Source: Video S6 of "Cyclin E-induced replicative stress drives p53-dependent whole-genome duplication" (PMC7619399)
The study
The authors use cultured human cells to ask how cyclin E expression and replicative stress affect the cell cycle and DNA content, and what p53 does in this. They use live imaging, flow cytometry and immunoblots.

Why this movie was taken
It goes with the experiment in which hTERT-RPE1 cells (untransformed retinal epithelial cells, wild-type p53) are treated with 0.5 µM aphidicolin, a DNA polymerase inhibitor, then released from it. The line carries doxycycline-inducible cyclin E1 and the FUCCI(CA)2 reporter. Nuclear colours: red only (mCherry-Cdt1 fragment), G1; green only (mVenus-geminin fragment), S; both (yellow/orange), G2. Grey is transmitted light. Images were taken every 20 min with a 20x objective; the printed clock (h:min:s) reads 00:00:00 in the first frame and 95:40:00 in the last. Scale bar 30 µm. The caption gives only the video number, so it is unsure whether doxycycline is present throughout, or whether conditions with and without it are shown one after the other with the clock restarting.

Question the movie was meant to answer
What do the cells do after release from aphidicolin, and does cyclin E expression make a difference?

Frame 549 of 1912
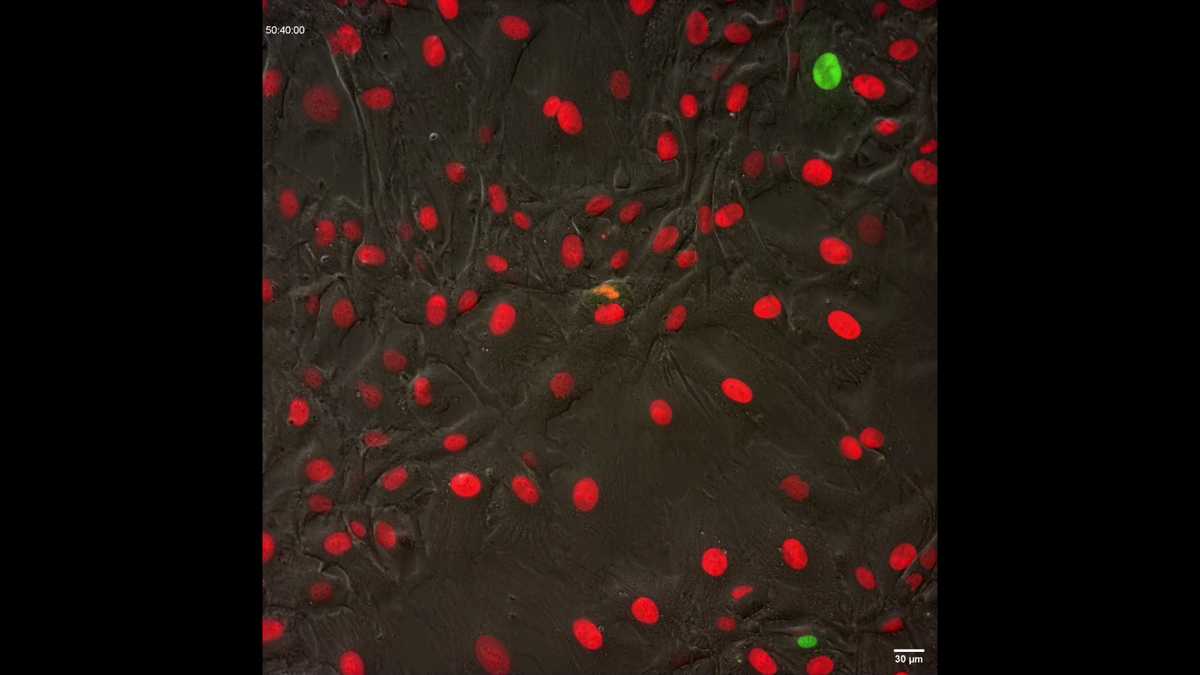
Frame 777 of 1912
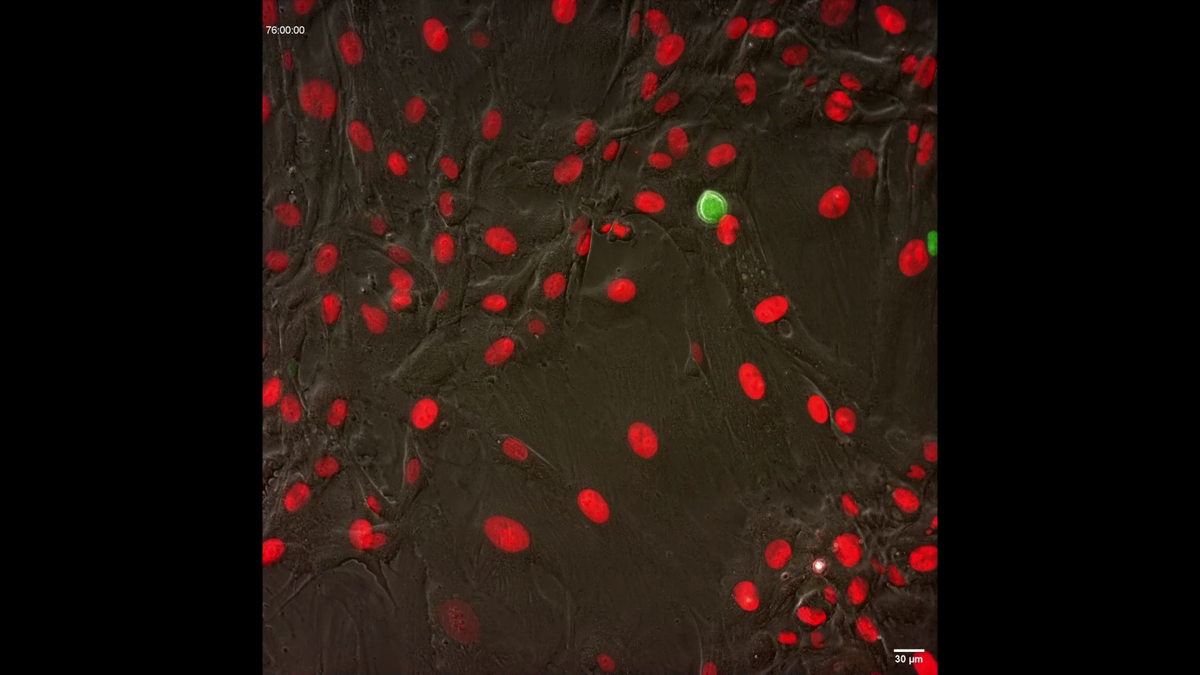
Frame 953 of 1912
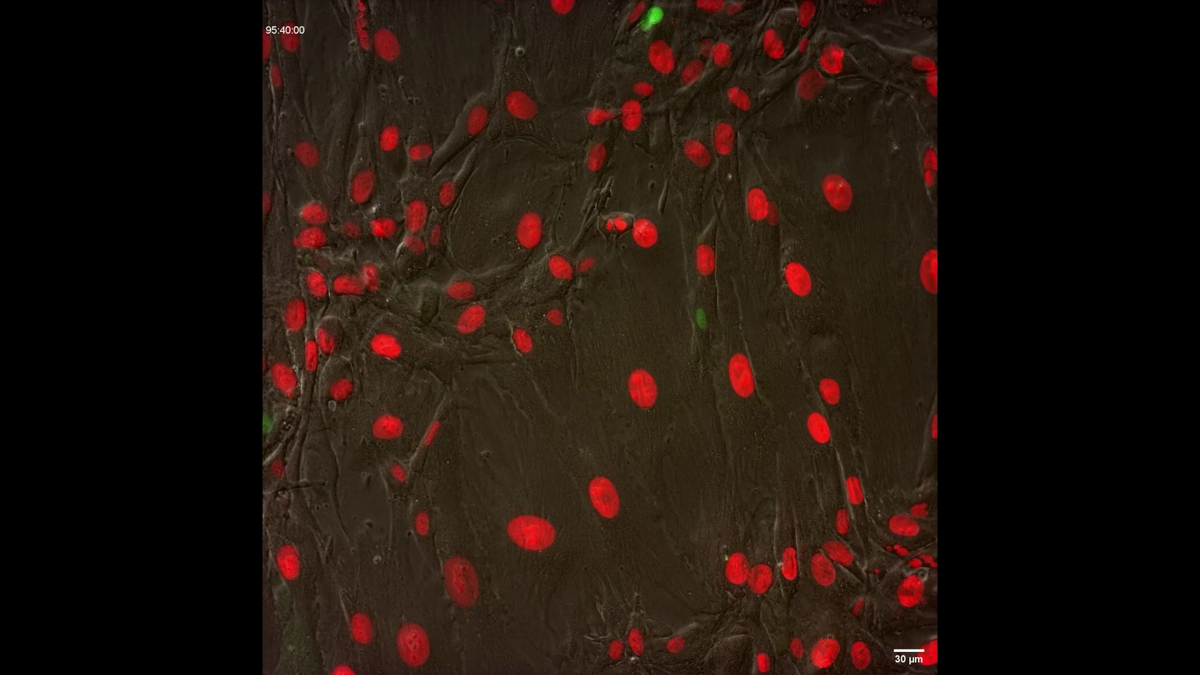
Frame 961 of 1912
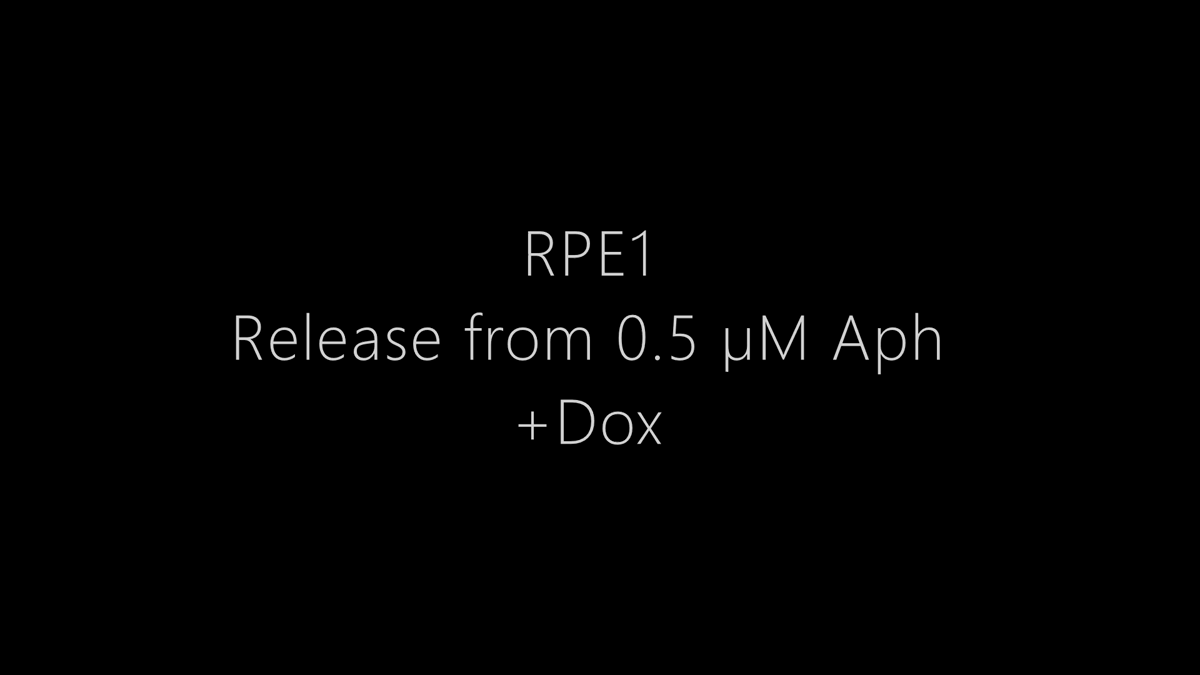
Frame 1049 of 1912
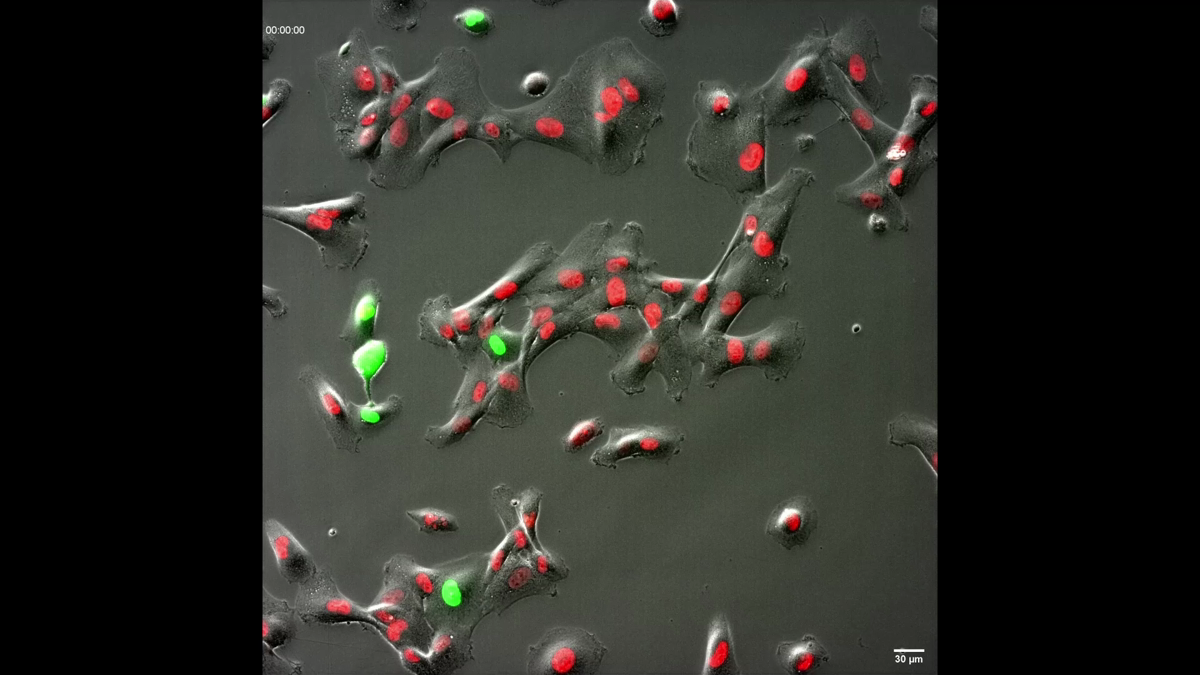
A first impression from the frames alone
Mitosis skipping passes through a second double-positive state, so Cdt1 returns before geminin has gone. Seen: several large, single, flat nuclei go from geminin alone to double-positive to weak Cdt1 alone over about 1-2 h, with no rounding and no second nucleus. The control does it too, so induction is not required. Established: CRL4-Cdt2 acts on Cdt1 only during replication, so Cdt1 recovery should mark the end of S phase, and APC/C-Cdh1 can be activated in G2 by p53-p21. Inference: these cells finish replication, switch on Cdh1 within an hour or two and re-enter G1 with doubled DNA. The short double-positive interval may mean that little ordinary G2 is spent before the decision. It also makes a double-positive snapshot ambiguous between G1/S, G2 and skipping unless its history is known.

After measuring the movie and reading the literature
The brief yellow flash is really long G2
Cells that skip division look yellow for only an hour or two because a bright green marker hides a red marker that has already been returning for about 3 to 9 hours, so the flash is the end of the ordinary G2 phase and not a new state.

The event is real. Eleven nuclei, five in the control half and six with doxycycline, lose the geminin reporter and remain as one dim Cdt1-positive nucleus, with no rounding and no sister. This is mitotic bypass, the paper's subject, and it does not need induction. Two +Dox examples named by the reader, near 26 and 58 h, could not be verified.

What cannot be tested here comes first: with no PCNA, DNA or Cdh1 signal, the movie shows neither completed replication nor the cause of geminin loss.

The timing claim does not survive. The reader saw green alone, then one or two hours of yellow, and inferred that Cdt1 returns just before geminin leaves. In the red channel alone, nuclei that look green are already red. After background and bleed correction, Cdt1 begins to return 2.7-9.3 h (median 7.1 h) before geminin half-loss in all 7 timeable nuclei; the other four were already partly red at the earliest usable point. When geminin starts to fall, red is at least half its later level in 11 of 11, though at least 80% in only 5.

Video S5, with aphidicolin present, is cleaner. In 23 of 23 timeable bypass-like nuclei the lead is 5.3-16.3 h (median 9.9 h), while the overlay-like yellow lasts 1.5 h. Red rises steadily through the geminin fall without a step. Thirty-one falls set aside by an area rule have shorter leads (median 7.3 h). Bleed is only 2-4% of green, and unclipped nuclei agree. Three dividing nuclei had leads of 3.6-8.9 h, so hidden double positivity is not peculiar to skipping.

The evidence is not all one way. A version without local background gave 1.3-2.7 h in four weak nuclei, and three nuclei still have leads of 2.7-4.0 h. An early decision in a few released cells is not excluded, but the sample is too small.

The plain explanation is that the state is G2. FUCCI(CA)2 makes G2/M cells red and green; the paper scores yellow as G2 and describes direct G2-to-G1 passage. Fig S1F draws it, and Fig S5H shows a green-yellow-red series without mitosis. Fig S7, on release, confirms 4N low-cyclin-B cells but no reporter timing. Its p53, p21 and Cdh1 tests support the mechanism the reader cited. What is left is a practical caution: overlay colour understates G2.

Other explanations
1. Cdt1 returns only 1-2 h before geminin goes, so little G2 is spent. Against: 0 of 7 leads here and 0 of 23 in S5 are under 2 h. For: the earlier measure gave 1.3-2.7 h in four nuclei, two of them untimeable. About 4% as a general rule.
2. Early red is green bleed-through. Against: the floor is 2-4% of green; corrected red does not drop when green goes (256); 4 unclipped timeable nuclei agree. About 2%.
3. A missed rapid mitosis. Against: decoded frames are 20-40 min apart; rounding lasted several frames in control mitosis 215, while the bypass nuclei keep one outline (11 of 11 here, 25 of 25 in S5). About 3%.
4. Replication is unfinished when geminin falls. Not testable here; the paper says EC-G1 DNA is slightly below G2 level in U2OS. Possible in some cells, about 20%; it would not alter the timing.

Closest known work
Nearest: PMC7619399 (source, opened). Same passage from double-positive G2 to EC-G1, including a still series in Fig S5H. It does not mention that the overlay hides red; that is a viewing caution, not biology.
PMC12316910 (passages opened): RPE1 FUCCI cells collapse from G2 to G1 after DNA damage through p53/p21, with G2 lengths and 4C G1; the damage source differs.
PMC7705701 (passage opened): FUCCI(CA)2 G2/M cells emit both red and green because the probe uses CUL4-Ddb1; no bypass.
PMC5418196 (search abstract only): p21 and APC/C-Cdh1 in G2 exit after damage.
Left as new: nothing of substance.

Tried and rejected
The first tracking run returned nothing and was replaced. Green-to-red tracks included mitoses, swaps and overlaps (215, 272, 292, 391), relabelled or removed by eye. A 50% recovery measure on raw red and a 25% measure without local background gave inconsistent leads for weak or truncated tracks; replaced by a check. My first draft said nuclei hold nearly all their later Cdt1 before the fall; after correction this is true (>=80%) for only 5 of 11 here and 19 of 25 in S5, so the claim is narrowed. Bleed-through and clipping were tested as the source of early red and rejected. In S5, 31 of 56 falls were set aside by an area rule; their leads are reported.

